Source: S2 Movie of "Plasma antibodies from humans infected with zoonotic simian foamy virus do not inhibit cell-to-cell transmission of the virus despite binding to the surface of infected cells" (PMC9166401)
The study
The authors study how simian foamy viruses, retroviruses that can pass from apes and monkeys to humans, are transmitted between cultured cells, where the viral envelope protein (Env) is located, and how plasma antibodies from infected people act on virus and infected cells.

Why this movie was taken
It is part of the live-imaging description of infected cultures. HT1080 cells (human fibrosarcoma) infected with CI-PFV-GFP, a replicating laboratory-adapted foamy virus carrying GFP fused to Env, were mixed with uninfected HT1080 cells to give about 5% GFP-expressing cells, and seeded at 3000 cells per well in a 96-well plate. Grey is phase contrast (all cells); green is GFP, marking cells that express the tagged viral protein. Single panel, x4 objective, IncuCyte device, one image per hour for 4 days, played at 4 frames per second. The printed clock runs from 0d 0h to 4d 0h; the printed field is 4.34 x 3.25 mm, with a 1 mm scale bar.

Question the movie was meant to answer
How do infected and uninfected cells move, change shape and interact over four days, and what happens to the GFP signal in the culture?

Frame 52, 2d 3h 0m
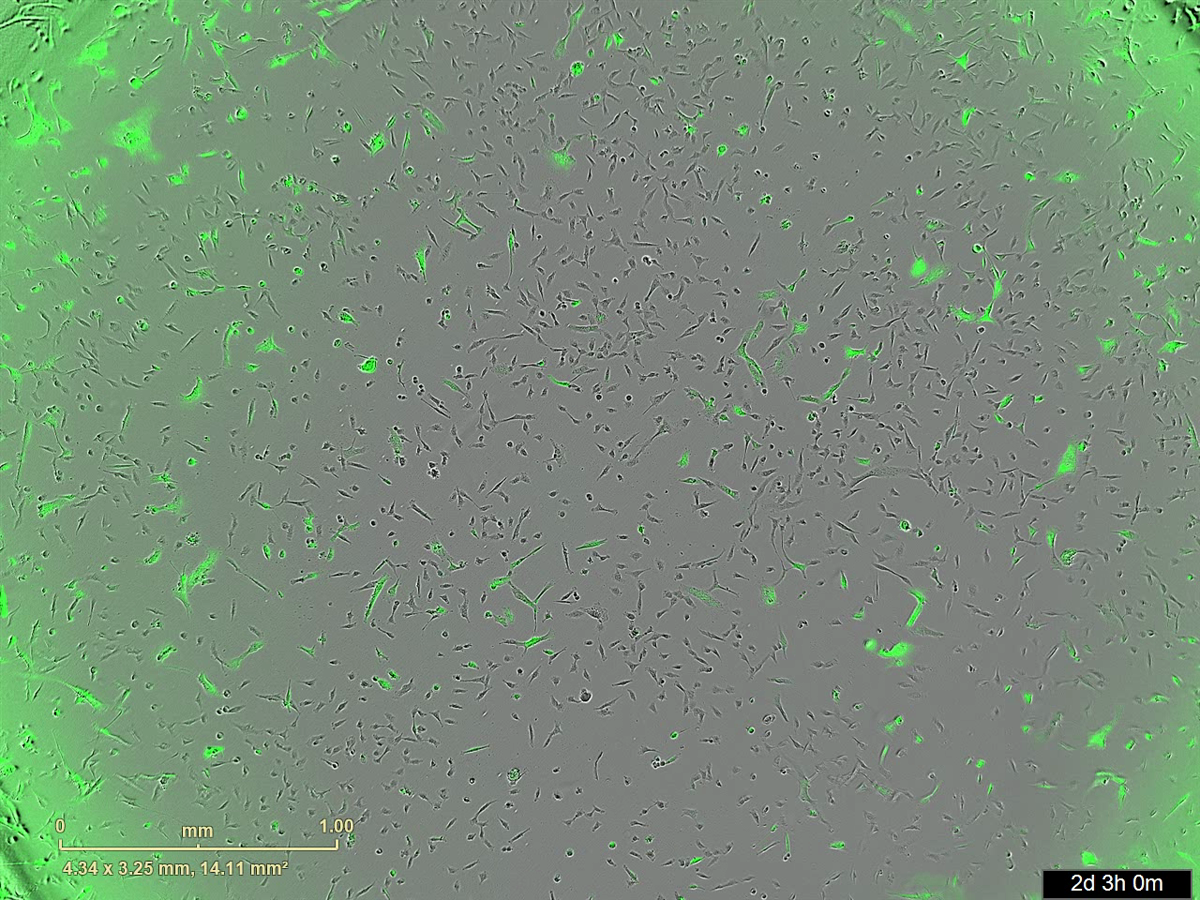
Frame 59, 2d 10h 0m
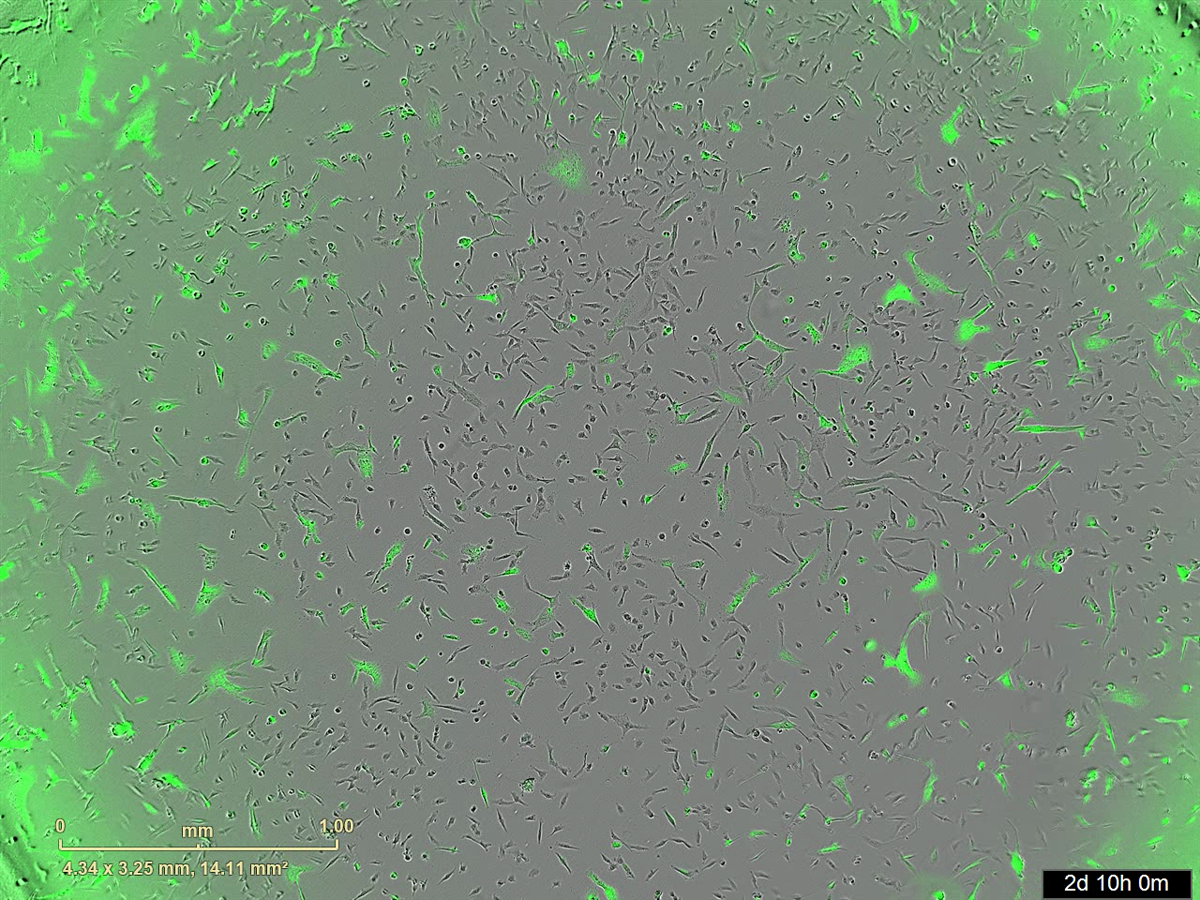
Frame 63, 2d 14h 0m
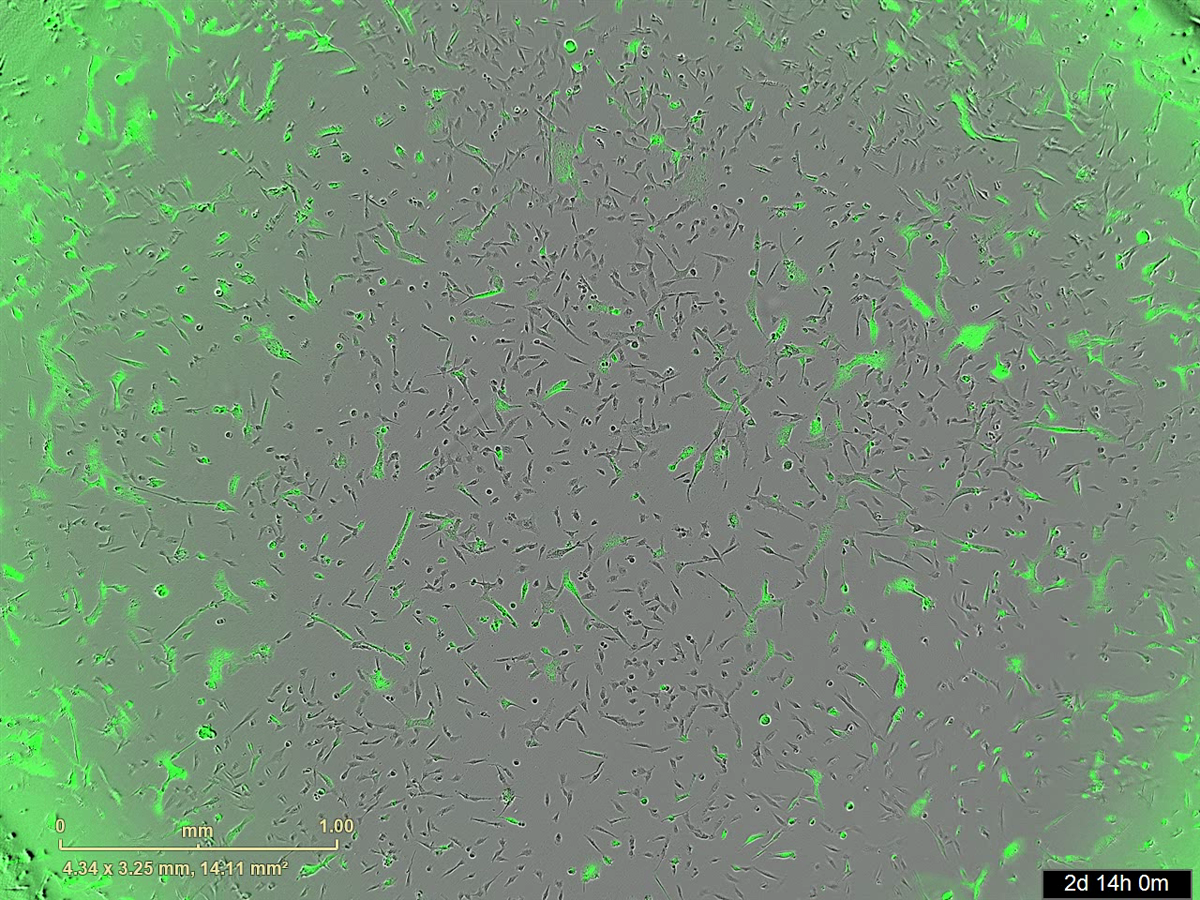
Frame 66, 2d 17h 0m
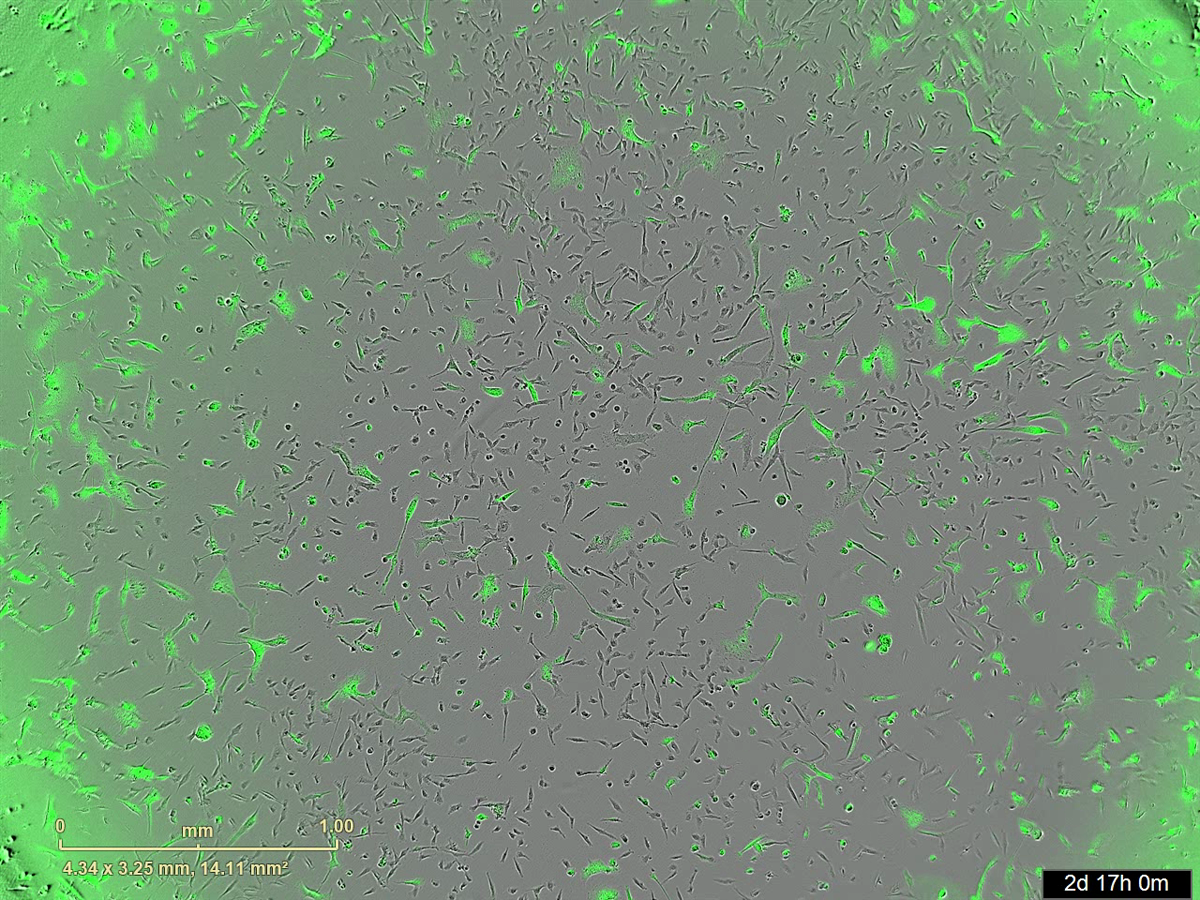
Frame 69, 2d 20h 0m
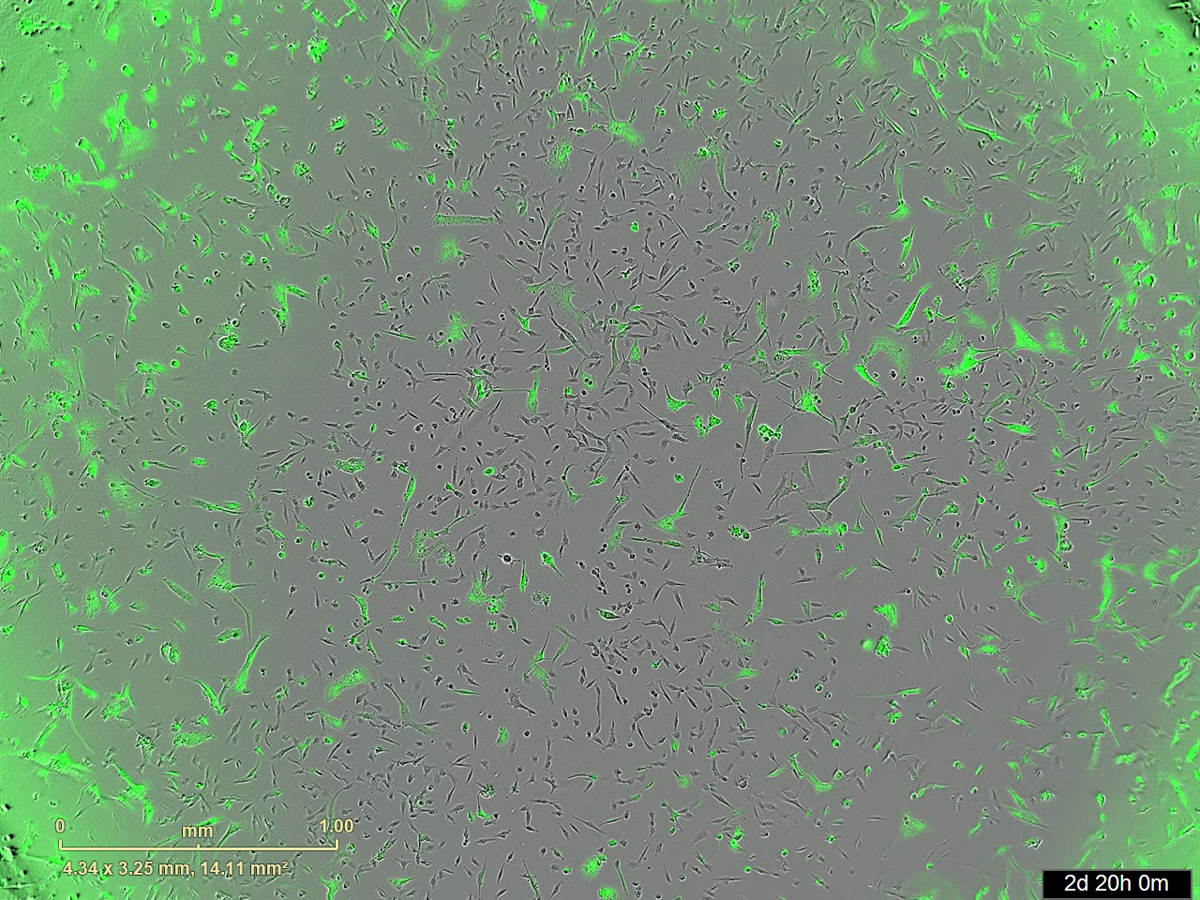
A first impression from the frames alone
Large Env-positive bodies are pulled into separate, persisting pieces without mitotic rounding. Seen: a body nearly 400 µm long at frame 57 is two spindles at frame 58. Another loses a trailing limb, and two more narrow at a waist and part. The pieces stay apart, and several change shape afterwards. Inference: opposing adhesions tear a thin cytoplasmic bridge, so fission may limit syncytium size and produce infected fragments, possibly without nuclei. Viral syncytia are usually described as growing by fusion, so repeated traction fission would be a counter-process. Alternative: closely apposed cells separating, since membranes and nuclei are unresolved.

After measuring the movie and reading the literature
Giant virus-infected cells appear to pull apart
In one film of foamy-virus-infected human cells, four of four large GFP-positive bodies that were re-examined stretched, thinned at a waist and came apart, but at one picture per hour and x4 it is untested whether each was a single cell or whether each piece has a nucleus.

The tests that would prove fission cannot be run here: cytoplasmic continuity, membranes, nuclei and traction are all unresolved at x4 and one image per hour. The one population test that could be run came out against the wider claim. A split detector run forward and in reverse gives 44 splits against 34 merges, or 33 against 23 at a higher threshold, with 48/53 and 52/61 in infected BHK-21 cells. There is no clear excess of splitting, and the detector mixes tearing with touching.

The observation itself holds. Four of four named bodies part, with five partings in one movie, at 3.62 um per pixel. A tailed giant with a GFP path of about 448 um at frame 57 is a rod and a spindle at 58. A broad giant loses a limb at 64-65 and a lobe at 66-67. A rod near the centre, followed from 70, thins to a thread at 90, breaks at 91 and has a gap of about 110 um at 92. A giant on the right has a waist at 93 and is two bodies at 94. No rounding is seen beforehand in three of the four; the broad giant is compact seven hours earlier and its earlier identity is uncertain. The upper piece of the central rod does not persist as a spread cell: it collapses to a small round body two hours after parting.

The best explanation is traction-driven cytofission, partly supported. For it: gradual outgrowth of the central strip from one outline, and no brightness step in two of four bodies. Against it: the brightness step in the central strip, the swelling in the first giant's tail, and contact of the broad giant's likely precursor with another bright body. Touch-and-part occurs in the same field, and so does rounding followed by respreading and a drawn-out bridge.

The BHK-21 movie adds one plausible case. The uninfected movies cannot test it, so dependence on the virus is unknown.

The source paper describes splitting lamellipodia, anchored uropods and trailing extensions, but in the text and figures examined not division of syncytia. The nearest work opened is tearing of crawling Dictyostelium by multiple leading edges and possible budding from PEG-fused NIH/3T3 cells. What is left as new is the setting only: a probable new case of a known kind.

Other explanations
(1) Apposed cells that touch and part: about 0.3 as the explanation of most events. FOR: in the same field a bright rod and a dim broad body overlap at 52-55 and are separate at 56. Splits and time-reversed merges are similar in number (HT1080 44/34 and 33/23; BHK 48/53 and 52/61), as touch-and-part would give. A bright-dim pair in BHK draws out a long strand and separates. AGAINST: B and D look uniform before parting. The touch-and-part example is itself not clean: the broad body looks brighter after contact (frames 56-58, not measured), so transfer or brief fusion is not excluded.
(2) Late separation of daughters after incomplete cytokinesis: about 0.15-0.2 for some events. FOR: two giants at (890,630) and (910,605) round at 48-50, show doublets at 49 and 51, respread as one outline, and one draws out a bridge at 53-55. AGAINST: no rounding seen in A, C or D; B uncertain.
(3) Tail retraction that leaves residue, the paper's own mechanism. FOR: small fragments, and C's upper piece collapses within 2 h. AGAINST: pieces of 4,400-10,000 um2 in A and D stay spread.
(4) Cytopathic break-up. FOR: cytopathic culture, C's upper piece. AGAINST: the other followed pieces stay spread.
(5) Artefact: about 0.03; partings in C and D are visible in phase.

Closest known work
Nearest opened: PMC2645504 (passages), a cytofission model; it describes adherent Dictyostelium lacking myosin II forming multiple leading edges that tear the cell into fragments independently of the cell cycle. Same: tearing by opposing fronts without mitosis. Differs: amoeba, mutant, no virus.
PMC10614354 (passages): polyploid and PEG-fused NIH/3T3 cells with possible budding of low-ploidy daughters on thin extensions. Same: fused mammalian giants shedding pieces. Differs: chemical fusion, mostly stills, no virus.
PMC4690882 (passages): small, motile, elongated HIV T-cell syncytia; no fission in the passages returned.
PMC5289631 (passages): review of HIV syncytia with long membrane tethers; no fission in the passages returned.
PMC9166401 is the source.
Left as new: only the setting, four bodies in one foamy-virus-infected HT1080 culture, if they are truly single cells. Mammalian traction-mediated cytofission and adhesion-dependent cytokinesis of HT1080 are recalled; searches did not return a paper to open.

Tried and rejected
Split/merge detector with time reversal as control: came out against an excess of splits. It recovers B (frames 64/65) and the giant at frame 53; A is absent from the printed lists, and the lists were cut before all late events, so recovery of C and D is not established. Hits viewed by eye mix tearing with touch-and-part and crowding, so it gives no usable rate. A first version printed nothing and was discarded. Uninfected movies as a negative control: rejected, no giants in sampled frames and no GFP. 'All pieces persist': rejected for C's upper piece. 'Giants here do not round': rejected, two neighbours do. My earlier wording that the touching rod and broad body keep distinct brightness is withdrawn; the broad body looks brighter afterwards.

